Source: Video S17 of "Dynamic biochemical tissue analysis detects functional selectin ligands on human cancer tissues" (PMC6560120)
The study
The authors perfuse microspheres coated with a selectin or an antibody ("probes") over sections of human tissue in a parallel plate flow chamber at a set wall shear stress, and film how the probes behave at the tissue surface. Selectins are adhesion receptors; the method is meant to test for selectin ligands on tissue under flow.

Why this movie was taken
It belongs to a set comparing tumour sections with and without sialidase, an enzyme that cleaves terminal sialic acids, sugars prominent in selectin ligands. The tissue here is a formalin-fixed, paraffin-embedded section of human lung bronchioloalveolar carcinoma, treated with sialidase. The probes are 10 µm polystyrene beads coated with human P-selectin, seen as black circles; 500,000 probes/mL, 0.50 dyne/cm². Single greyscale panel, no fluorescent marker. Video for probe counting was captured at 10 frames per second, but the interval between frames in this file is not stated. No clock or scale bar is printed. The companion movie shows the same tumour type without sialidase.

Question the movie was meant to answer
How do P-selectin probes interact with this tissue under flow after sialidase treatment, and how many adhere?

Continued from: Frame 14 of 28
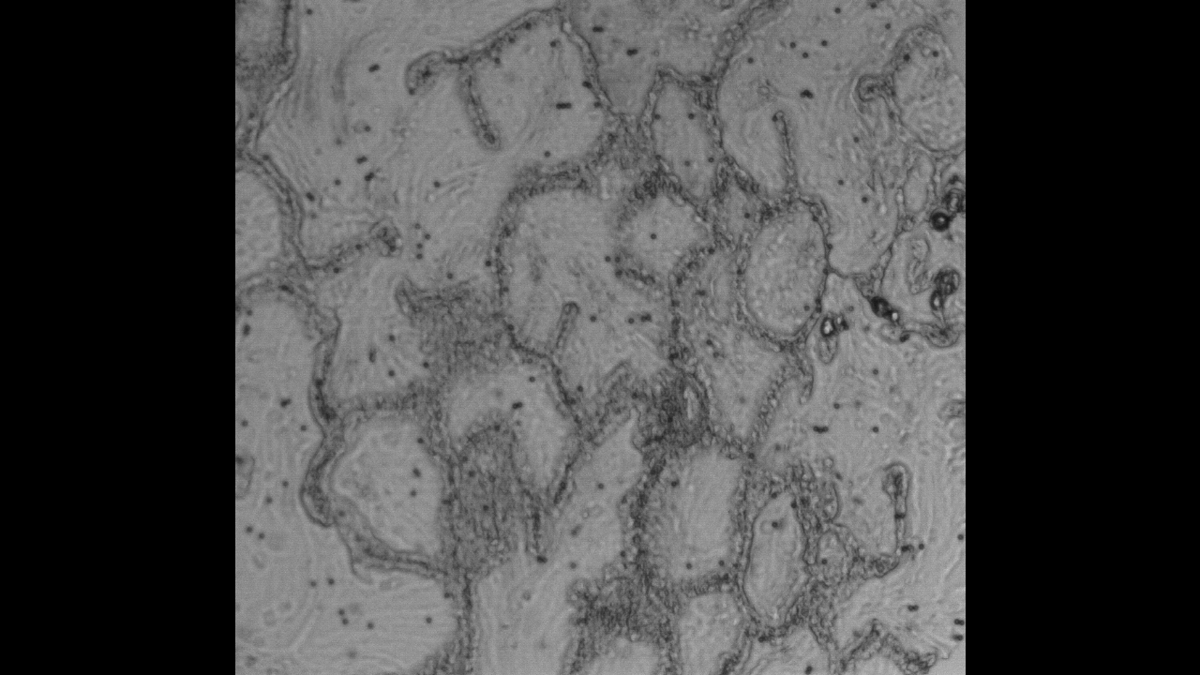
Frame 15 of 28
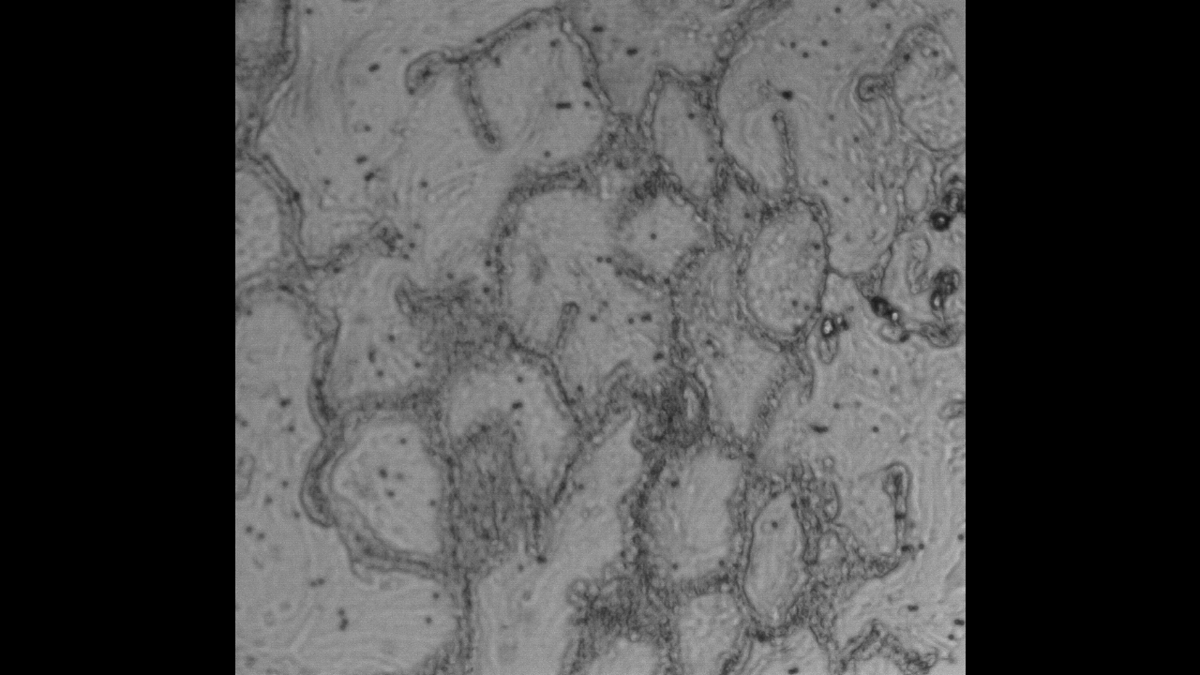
Shear still moves P-selectin probes over the tumour cells, and the only recent arrest to persist is beside other probes. At the foot of the free-ended septum, the probe lodged against a fixed neighbour has now held for two intervals, which favours attachment over a brief pause. Residual ligand, bead-to-bead sticking and a surface snag all remain open. On the dense mass I can identify no held probe; those I can follow advance about 2 to 3 diameters. Focus is poor in this frame, so blurring says nothing here about a probe's height, and faint contacts on cells could be missed.

Speed again does not follow the cells beneath. A single probe passes the fixed airspace doublet at about 2.4 diameters per frame, like those on the mass. In the airspace beyond the mass, neighbouring probes cover about 2.7 and 4.4 diameters, probably because they travel at different heights. One probe at the edge of the cellular patch drops to about 1.7 while one just off it keeps to 2.3. Brief bonds could brake the slower one, but near-wall drag suffices. The triplet and doublet hold.

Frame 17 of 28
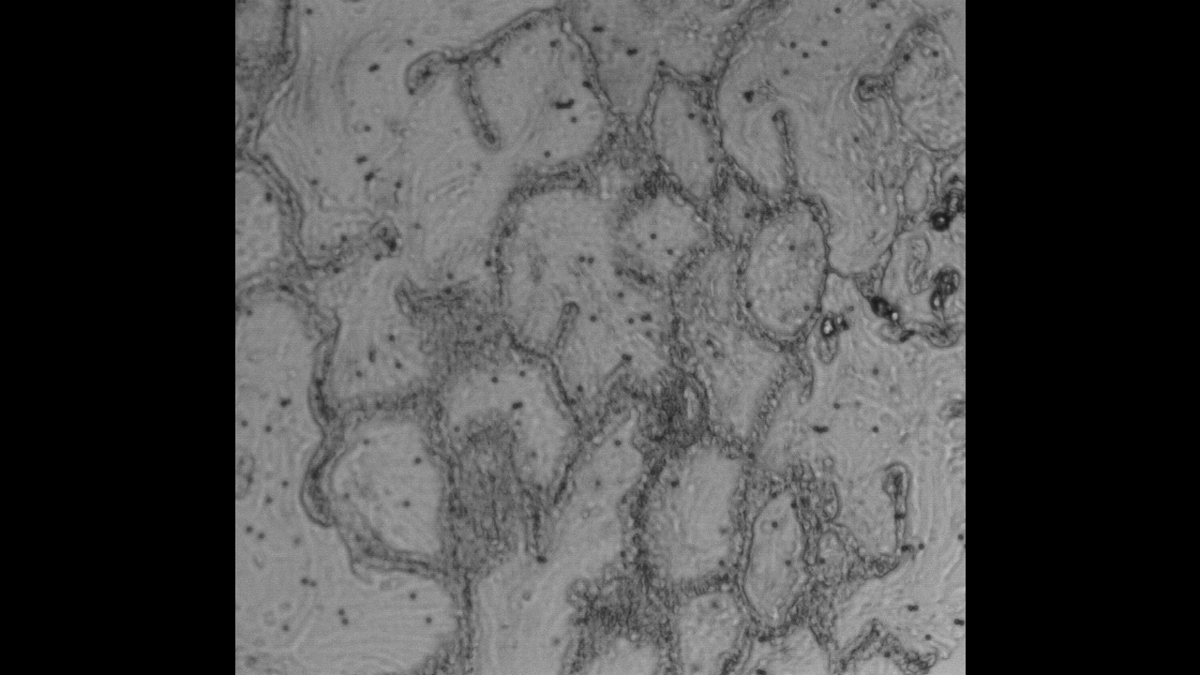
Shear carries single, paired and aggregated P-selectin probes over the tumour at nearly steady speeds, with no clear new arrest on cells. Two probes leaving a short septum for open airspace keep their spacing and step about 1.8 diameters in both intervals. Another crosses the upper edge of the dense mass at roughly two to three. A larger aggregate passes the free tip of a septum at almost four per frame and changes outline as if tumbling; even its several potential contacts produce no evident braking.

The clearest slowing is away from cells: a probe reaching the fixed triplet beside the T-shaped septum drops from about two to 1.2 diameters per frame as it touches. A collision with a bound obstacle is probably enough to explain this, so slowing alone should not be read as ligand binding. The image is still soft, so a weak tether on dense tissue could be missed. The probe lodged at the foot of the free-ended septum still holds, as does the doublet beside the mass.

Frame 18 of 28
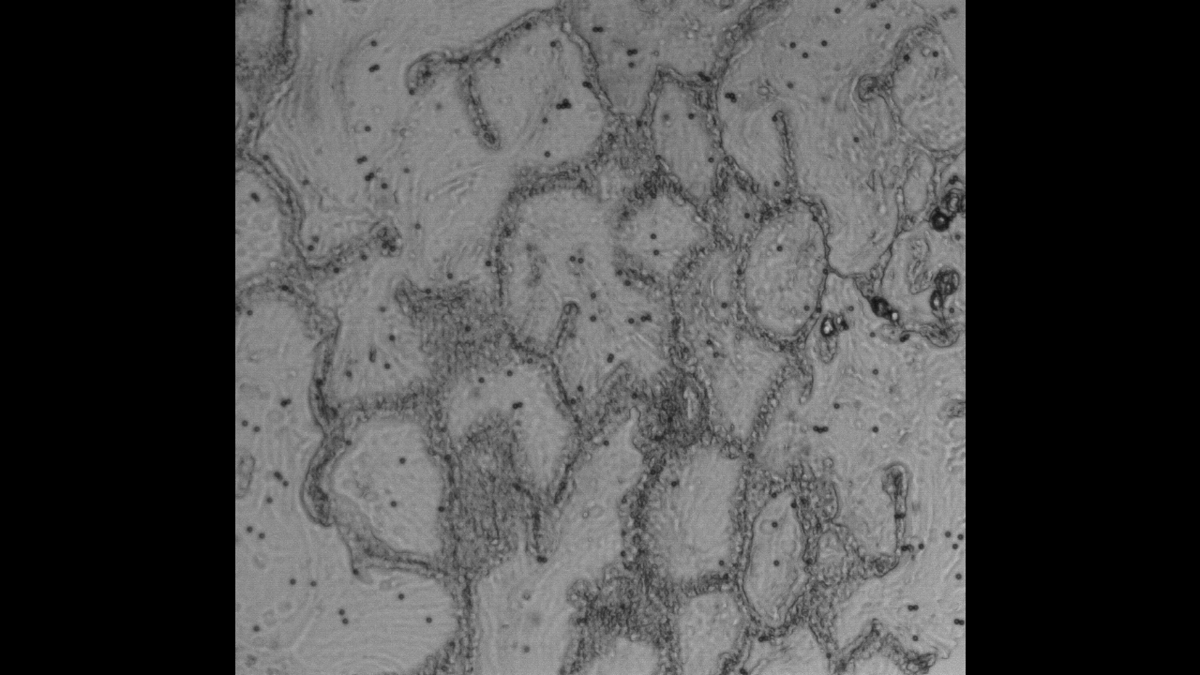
Shear still moves P-selectin probes over the tumour as readily as over empty airspace, with no definite new capture. On the dense cellular patch, one probe advances about two diameters and another about four. In the airspace to the left of the patch, two probes step about 2.1 to 2.2 diameters past one that stays fixed. Two probes in the mass-filled airspace both move about 2.7 to 2.9. Similar pace with or without cells again favours near-wall transport over ligand-dependent rolling.

In the oval airspace, one probe travels about two and a half diameters, while another crosses the cell-lined wall at about five. A doublet beside the septum above and to the right of the mass moves about two and a half diameters and turns, as tumbling predicts. The aggregate keeps its pace of about 3.6.

Meanwhile several single probes on the septum bordering the mass-filled airspace hold, as does the doublet beside the mass. Attachment therefore persists both on and off cells, and residual sialidase-resistant ligand cannot be separated from nonspecific sticking.

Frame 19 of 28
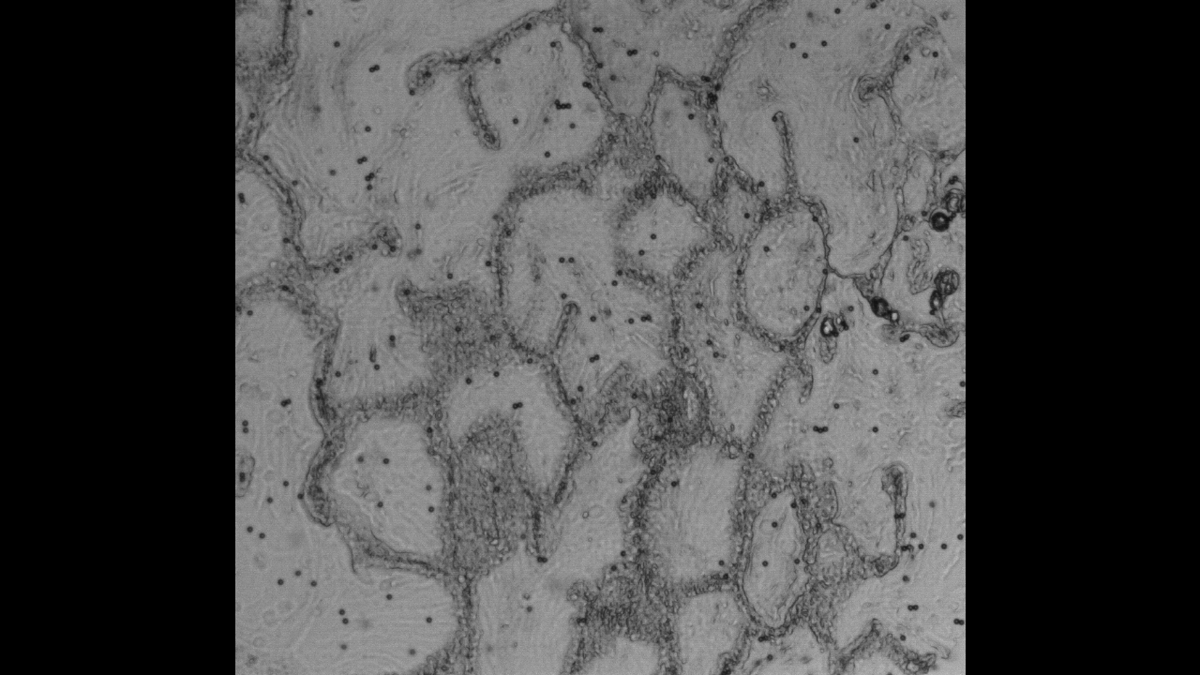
Shear now carries the P-selectin aggregate onto a cell-lined septum, the best chance yet for many contacts to form at once. It arrives in a step of roughly three and a half diameters, close to its earlier pace, so the tumour cells have not braked it on approach. Whether it is held there needs the next frame.

Beside the T-shaped septum, the probe that ran into the fixed triplet is working past it: it slowed to about 0.9 diameters on contact and now moves on by one and a half to two, toward the triplet's downstream side. That supports the obstacle explanation for its slowing, though brief bead-to-bead sticking would look similar.

Elsewhere, a probe on the dense cellular patch steps about 2.2 diameters, against 2.4 to 2.7 in neighbouring airspaces. This slight lag could reflect drag near rougher tissue or very brief bonds, and is too small to show rolling. A doublet beside the short free-ended septum moves about 2.8 diameters, while the doublet beside the mass stays fixed. The probe lodged at the foot of the free-ended septum also holds. I see no definite new capture on cells.

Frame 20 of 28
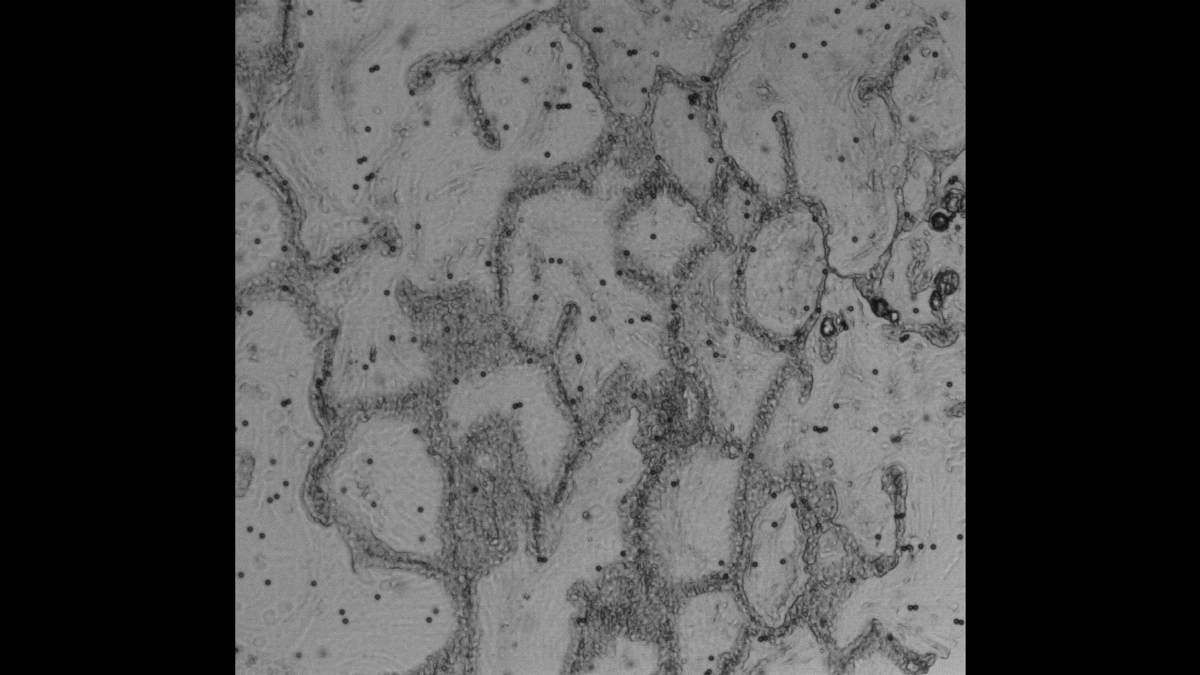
Shear carries the P-selectin aggregate straight over the cell-lined septum and into the next airspace by four diameters or slightly more, at or above its earlier pace. Its several possible contacts with tumour cells therefore formed no lasting tether. A doublet beside the short free-ended septum also advances more than three diameters while turning from nearly flat to nearly upright, as expected for tumbling in shear.

Cells still do not set the pace. One probe on the dense mass moves more than four diameters and one on the patch about two, yet one over the airspace to the left of the mass drops from 2.7 to about 1.3 beside loose luminal material. That weakens my last note's hint of a lag on the patch: slowing occurs away from septal cells too.

Beside the T-shaped septum, the delayed probe has cleared the fixed triplet at normal pace, which favours collision over lasting adhesion. With focus back, no new probe is fixed on the dense mass, but the one at the foot of the free-ended septum is still lodged against its neighbour after seven intervals, a lasting arrest. The doublet beside the mass and the septum-tip pair hold.

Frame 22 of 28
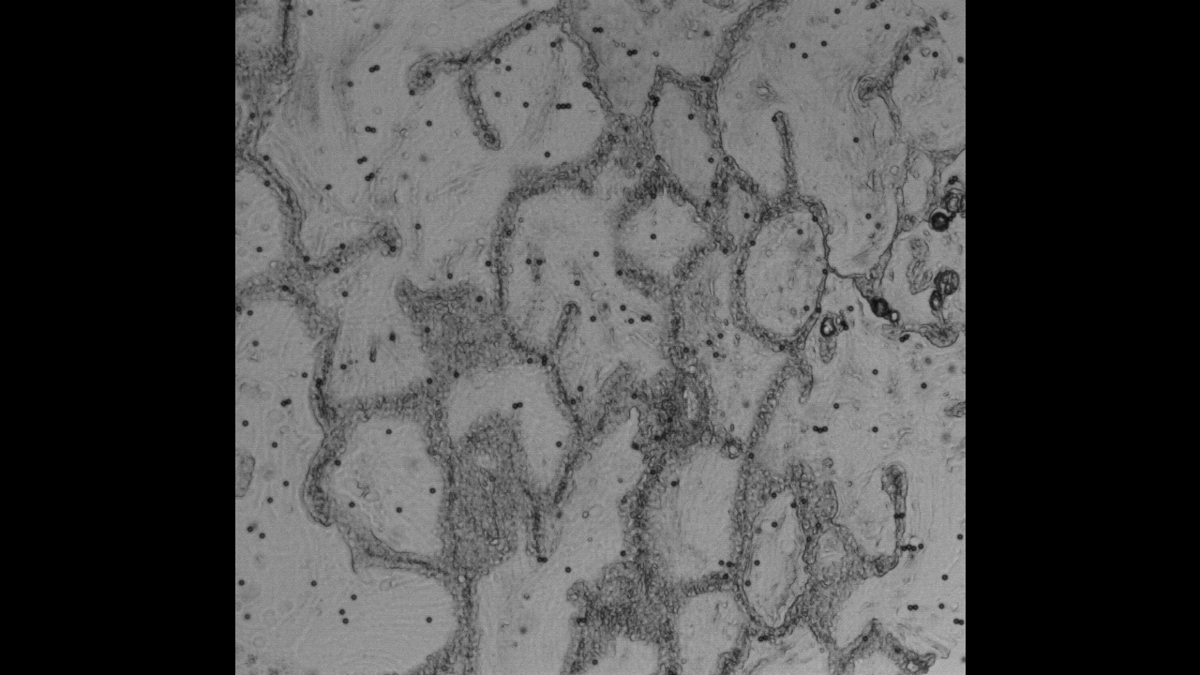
Shear still moves most P-selectin probes freely over the tumour cells. At the foot of the free-ended septum below the right-hand open space, one moving probe works along the row of fixed ones, its step dipping from about 2.2 diameters to 1.6 and recovering. Contact with fixed probes explains that without new ligand.

In the central airspace, two probes follow the same path across a small clump of luminal material, perhaps shed cells or secretion. The leader clears it at about 2.6 diameters; the follower now lies on it after a step of about two, so its next move will test that material.

Elsewhere the cells give little resistance. One probe leaves the dense mass and crosses its bordering septum into the next airspace at a steady four or more diameters. The aggregate crosses its narrow airspace at nearly four per frame and is now over the far septum, a second test of multivalent contact. A doublet tumbles upright, flat and upright again while advancing about three and a half diameters onto a branching septum. The triplet, the doublet beside the mass and the septum-tip pair hold.

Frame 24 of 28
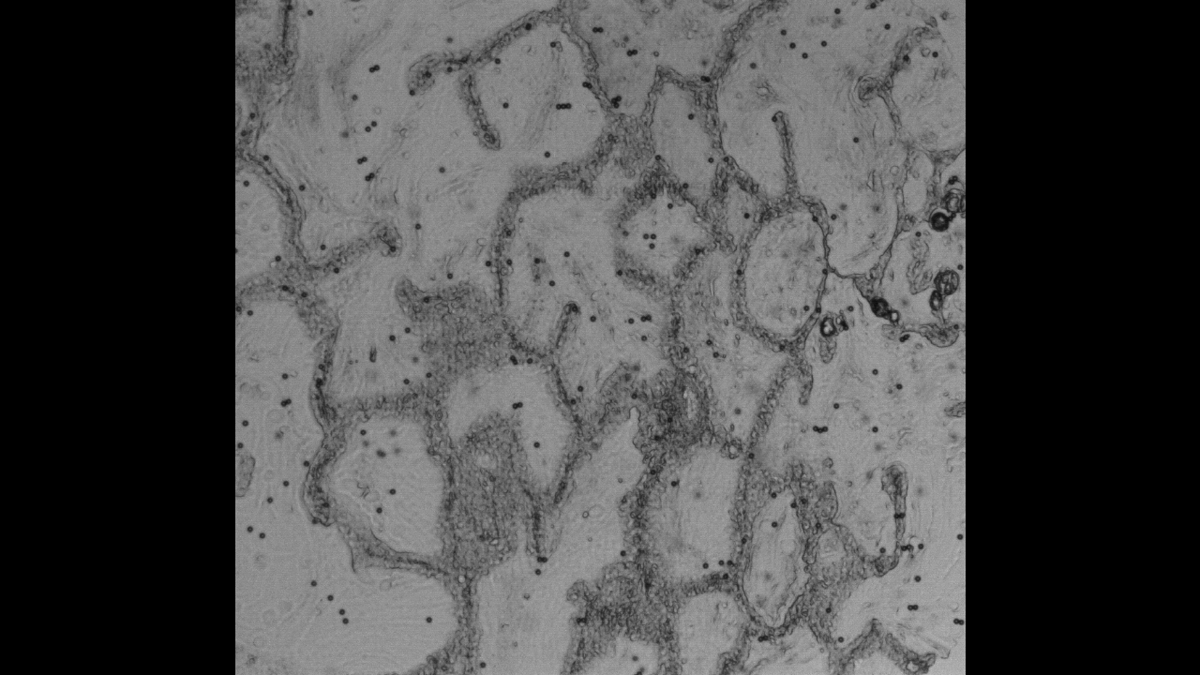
One P-selectin probe has been caught in the central airspace. The follower of the pair that crossed the luminal clump fell from about two diameters per frame to half a diameter and then to none, while its leader moved on at two. No neighbour blocked it, so the clump itself is holding it, by residual ligand or by nonspecific sticking. Because the leader passed over the same material, capture there is a matter of chance or of bead coating.

The aggregate has failed its second test: shear carries it off the far septum by nearly four diameters per frame, so several potential contacts again form no lasting bond with tumour cells. A doublet runs up to a fixed probe on the septum below the dense patch, overlaps it, and comes out downstream, leaving that probe in place. One probe crosses the left wall of the lower-left airspace at about 3.3 in both steps, while two cross the patch at about two and five. At the foot of the free-ended septum, the passing probe has cleared the fixed row.

The fixed probe in the polygonal airspace left of the oval one has gained two neighbours, whose persistence is untested. The triplet and the doublet beside the mass hold.

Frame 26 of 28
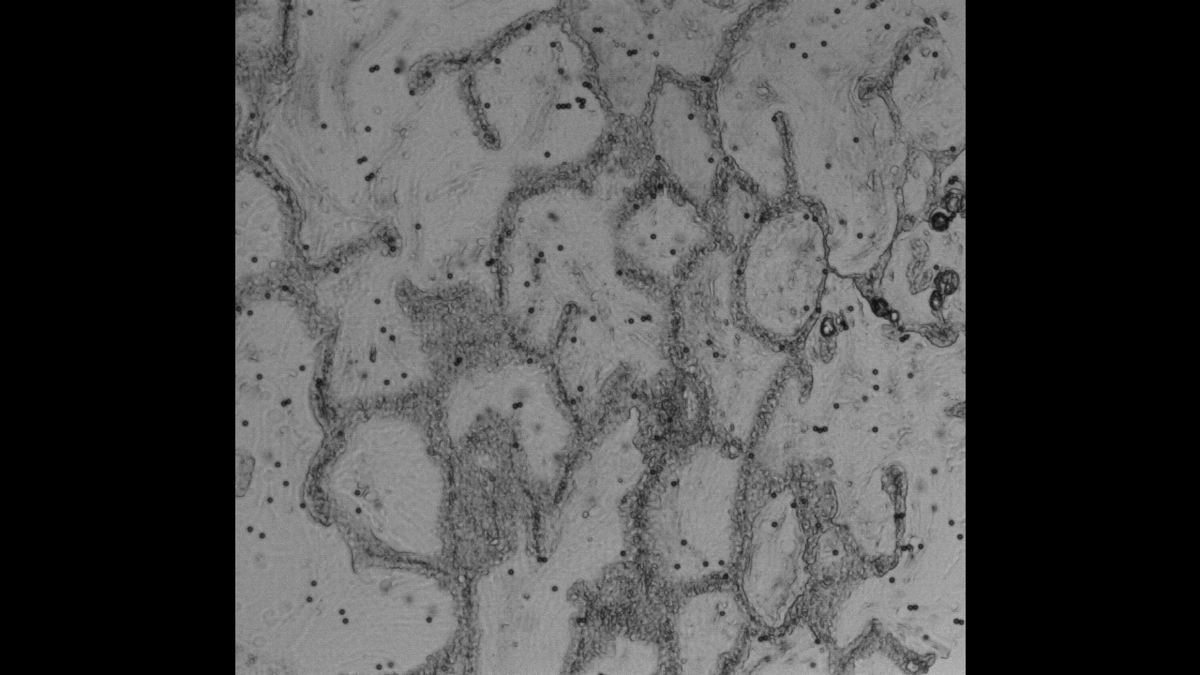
Shear carries P-selectin aggregates, doublets and singles over more tumour cells without a lasting capture there. The aggregate crosses the cell-lined septum beside the triplet's airspace at a steady three and a half diameters per frame and comes out just upstream of the triplet, a third tissue contact without arrest. The doublet that overlapped the fixed probe travels over the dense cellular patch at nearly six diameters per frame, turning as it goes. A single probe leaves the patch at about five, while slower singles downstream step 2 to 2.5. Another has moved onto the thick septum above the polygonal airspace at 2.6 without slowing yet.

One probe does slow on the left wall of the central airspace, from about two diameters to 1.2, as it closes on a stationary probe. Contact at that spot makes collision the simpler explanation, but residual ligand is possible.

The probe caught on the luminal clump has not moved for three intervals, even with another passing close by, so that arrest is lasting. The fixed probe in the polygonal airspace loses both neighbours. The probes at the free-ended septum's foot, the triplet and the doublet beside the mass hold.

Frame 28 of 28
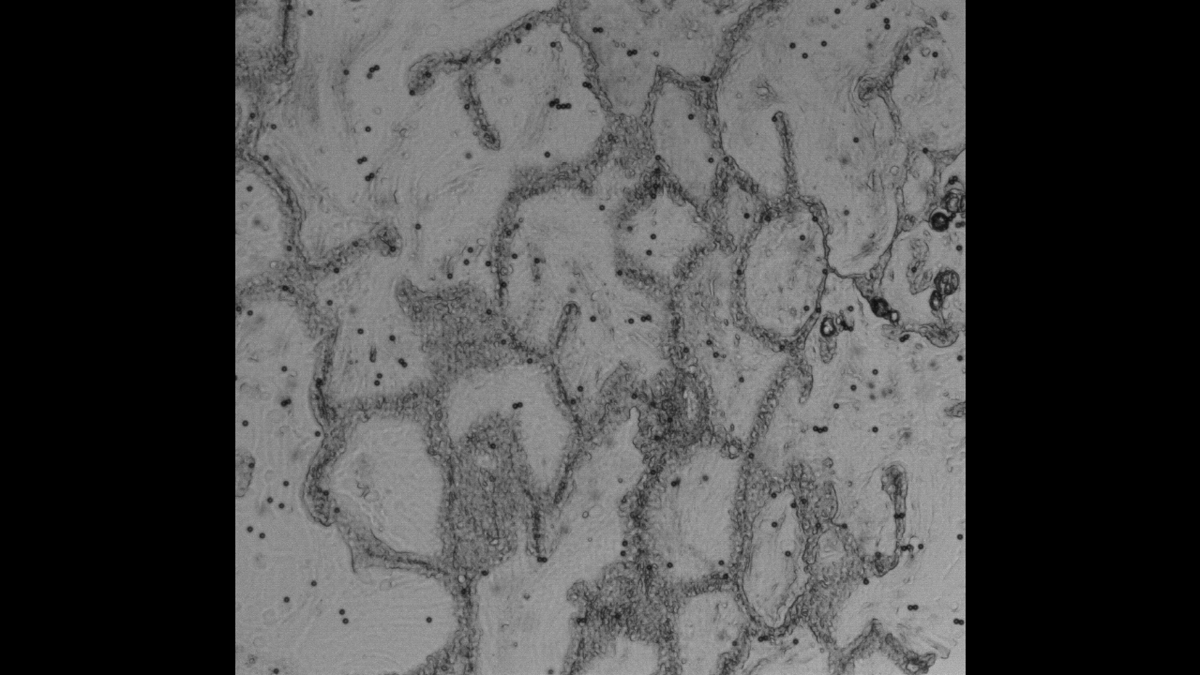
The movie ends with the first arrest on tumour cells. A P-selectin probe that came onto the thick septum above the polygonal airspace at about 2.6 diameters per frame falls to under half a diameter and then almost to rest, with no fixed probe touching it. A bond to residual ligand would do this, but so would a snag, and two intervals do not prove it lasting.

Shear otherwise still carries probes over the cells. The probe that slowed on the left wall of the central airspace passes its stationary neighbour at about two diameters and speeds up to more than three, as expected after a collision. The aggregate slides past the fixed triplet, slowing from 3.5 diameters per frame to below three; the triplet holds. The doublet leaves the patch at five to six, while singles on the dense mass and left of the patch share a pace of about 2.1 to 2.4, with and without cells beneath.

Three arrests have lasted since they formed: the far-left doublet, the probe at the free-ended septum's foot and the probe on the luminal clump. All lie over airspace material or against other probes. Captures are thus rare, as expected if usable ligand is sparse, but attributing that to sialidase needs the untreated section.

